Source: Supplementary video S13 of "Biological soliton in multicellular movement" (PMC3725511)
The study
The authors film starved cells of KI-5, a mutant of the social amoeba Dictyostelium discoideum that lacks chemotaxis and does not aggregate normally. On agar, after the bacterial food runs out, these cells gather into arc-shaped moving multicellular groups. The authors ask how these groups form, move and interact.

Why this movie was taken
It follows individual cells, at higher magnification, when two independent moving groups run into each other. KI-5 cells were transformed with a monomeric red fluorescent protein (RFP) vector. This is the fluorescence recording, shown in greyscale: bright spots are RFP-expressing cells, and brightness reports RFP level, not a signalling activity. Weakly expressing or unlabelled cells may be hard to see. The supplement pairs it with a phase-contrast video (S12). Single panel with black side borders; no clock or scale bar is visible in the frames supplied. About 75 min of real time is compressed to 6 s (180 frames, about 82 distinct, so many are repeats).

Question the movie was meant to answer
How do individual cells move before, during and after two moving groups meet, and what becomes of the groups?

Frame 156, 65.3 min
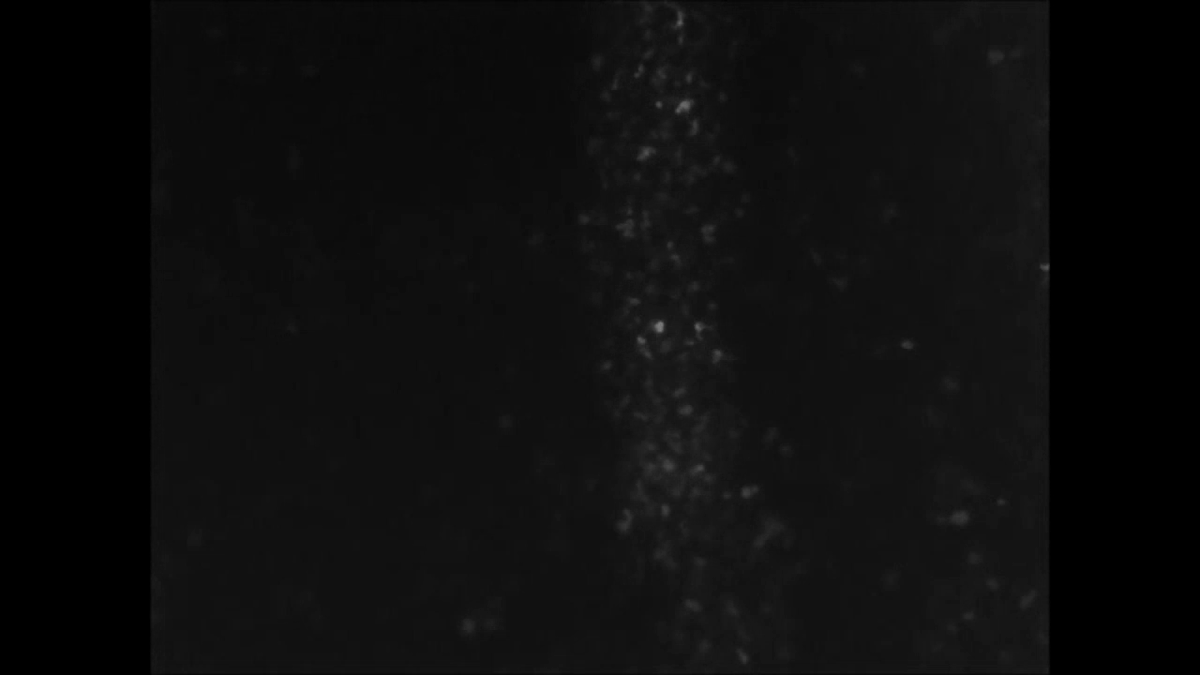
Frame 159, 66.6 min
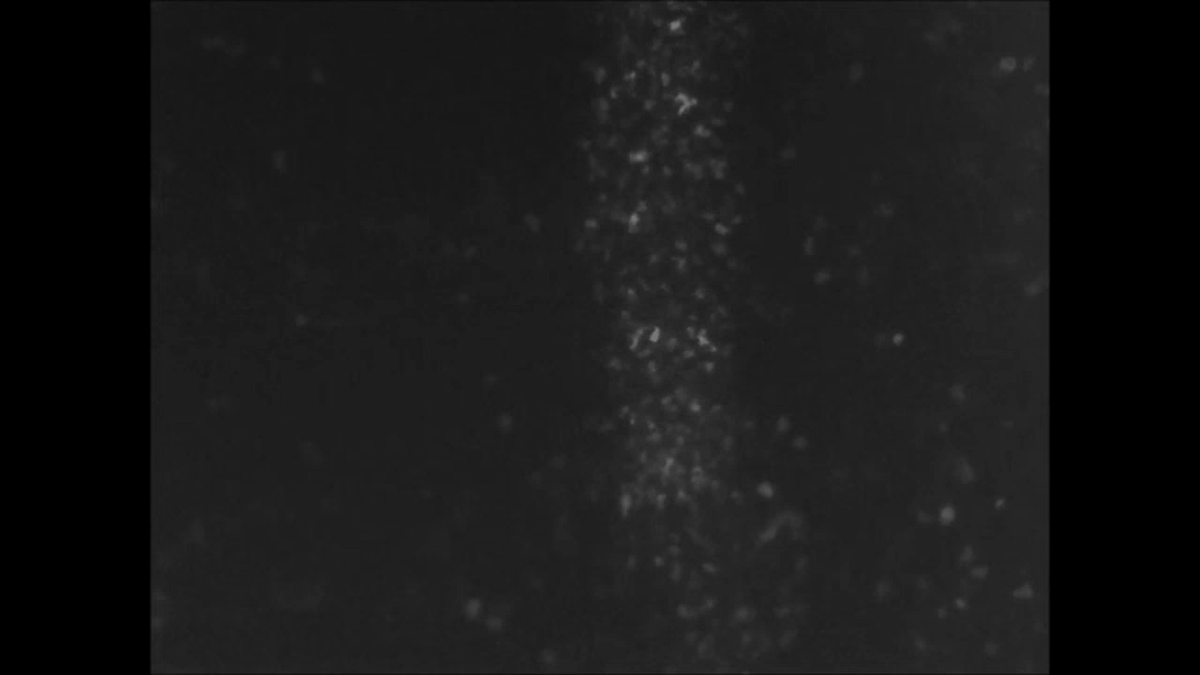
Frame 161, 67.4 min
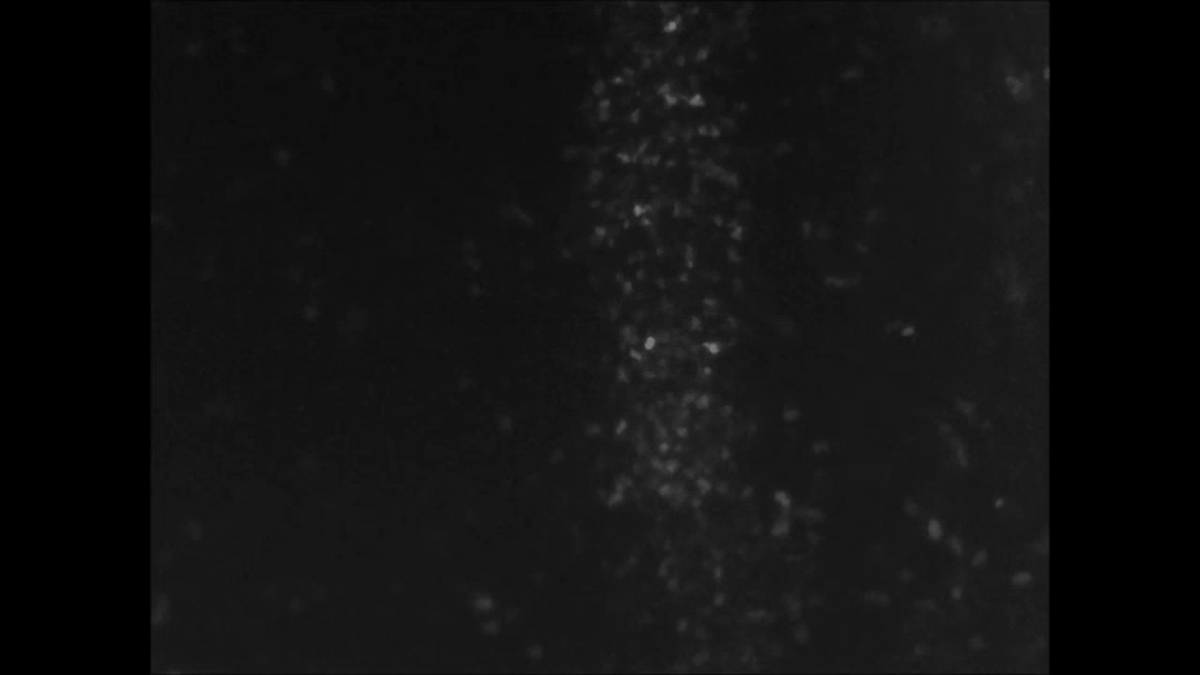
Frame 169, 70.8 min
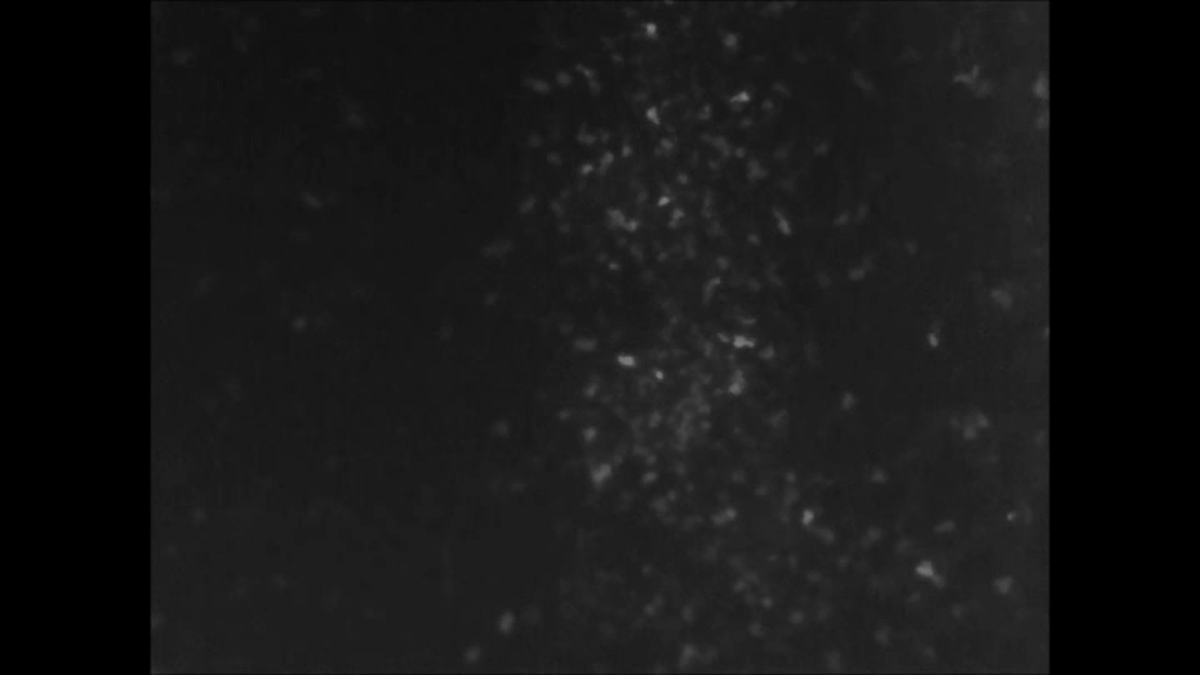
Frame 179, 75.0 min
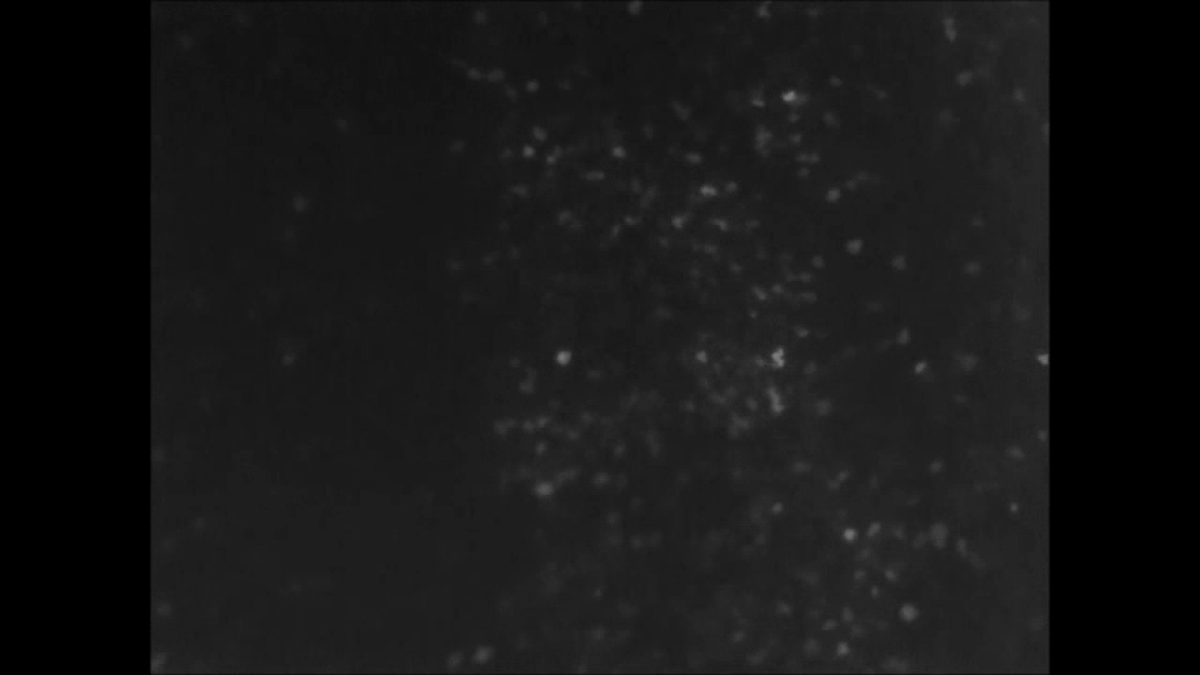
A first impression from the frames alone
Two neighbours from the same group leave the jam in opposite directions. Both cells arrive with the second group and sit close together in the crowd. From about 67 to 75 min one keeps the group's original heading and emerges on the far side, while the other goes back. Shared origin and nearly shared position therefore did not fix the outcome. Inference: local contacts in the jam may reset polarity in some cells and not in others, so an emerging group would carry exchanged members. In other work, colliding bands of this mutant appear to pass through each other. Mixed pass and turn-back behaviour would make that a property of the pattern more than of every cell.

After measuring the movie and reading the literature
Neighbouring cells leave a collision in opposite directions
When two moving groups of slime-mould cells run into each other, two bright cells that arrived side by side in one group leave in opposite directions, which fits what the source paper already reports for cells in this same movie.

What cannot be tested comes first. The claimed cause, polarity reset by local contacts, needs two-colour groups, denser sampling and a polarity marker; none exists here. None of the 4 other movies opened offers a second collision with visible single cells.

The observation itself is there. The movie follows RFP-labelled, non-chemotactic Dictyostelium as two groups meet. Cell P enters from the right and keeps going left, from x=825 to x=563. Cell Q enters beside it, reaches x=686 at frame 146, and returns to x=779. They are closest, 20 pixels, at about 61 min; by frame 161, where the reader's window opens, they are 63 pixels apart and Q has already turned. 

Identity is the main danger. Automatic linkers joined exit cell P to a dim left-group cell more often than to P (44 of 81 settings). Brightness argues against that: the join needs a rise of about 3.7-fold in one step, and none of 117 isolated control steps rose even 2.8-fold. Some steps of my own P and Q paths also flicker outside the control's 95% range, so this is strong but not absolute. A P/Q exchange would not matter, since both came from the right.

A third same-group cell, R, got ahead of P, lay about 18 pixels from it at frame 164, then turned back. A fourth, T4, lower in the field, also returned. So 1 of 4 followed right-group cells passed and 3 returned. These were selected bright cells in one collision, so this is not a rate and says nothing about most cells or about the left group.

Shared origin therefore did not fix the fate of these cells. That nearly shared position had no influence is less secure: P and Q kept their left-right order, and position at frame 154 correlates with later displacement (rho 0.63, n=22, error-prone tracks). R speaks against place being the whole rule. Passive circulation in the ridge seen in phase contrast also remains possible.

The source paper already makes the main point. It says cells maintain or reverse, separating in two directions independent of the original one. Fig. 4 marks two cells of the right-hand group; by position the maintaining one is P and the reversing one T4, with Q visible but unmarked. Later work on this mutant describes bands that appear to pass through each other, without single-cell collision fates in the passages I read. Myxococcus ripples show mostly reversals with some cells passing.

What remains is a small unreported detail: near neighbours took different exits, and one turned about 6 min before the stated window.

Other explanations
1. Exit side depends on place across the ridge. For: at frame 151 P (663) is just left of the spot median (667) and Q (691) right, and each leaves on its own side; position at 154 correlates with displacement to 174 (rho 0.63, n=22, p=0.0015; 0.63, n=21 after removing the single track among them that is P, Q or R). Against: tracks are error-prone, cells at 650-690 go both ways (6 right, 4 left of 10), and R returned from left of P. About 45% as a bias, 5% as a complete rule.
2. Identity error, exit cell P being a left-group cell. For: linkers favour it. Against: 0 of 117 control steps show the needed brightness jump, and the authors' arrow follows P. About 4%.
3. P and Q swap: immaterial.
4. Passive carriage by circular gliding in the mound. For: the paper describes it; P, Q and R drift down together. Against: no closed orbit seen. About 30%, not excluded.

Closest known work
PMC3725511 (opened), the nearest: same movie and conclusion. Left as new: only that the two fates occur in near neighbours, and the timing.
PMC7213982 (opened, passages): bands of this mutant appear to pass through each other, with member turnover and contact following; no single-cell fates in band collisions in the passages read.
PMC13710842 (opened, passages): pairs of these cells align or pass by on collision; no band-collision fates in passages read.
PMC3459850 (opened, passages): Myxococcus ripples look as if they pass but reflect; 75% of tracked reversals occur in crest collisions and some cells pass through. Similar mix, different organism.

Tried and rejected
Automatic tracking through the jam: unstable over 81 settings; consensus kept 6-8 whole-collision tracks, with P's exit joined to a dim left-group cell, so pass/return fractions for the population are not reported. Greedy forward tracking of P and Q jumped to wrong cells. Phase-correlation drift check failed on a library argument; speck centroid used instead. Two-colour groups, denser sampling and a polarity reporter are needed for the mechanism and cannot be had from these files.

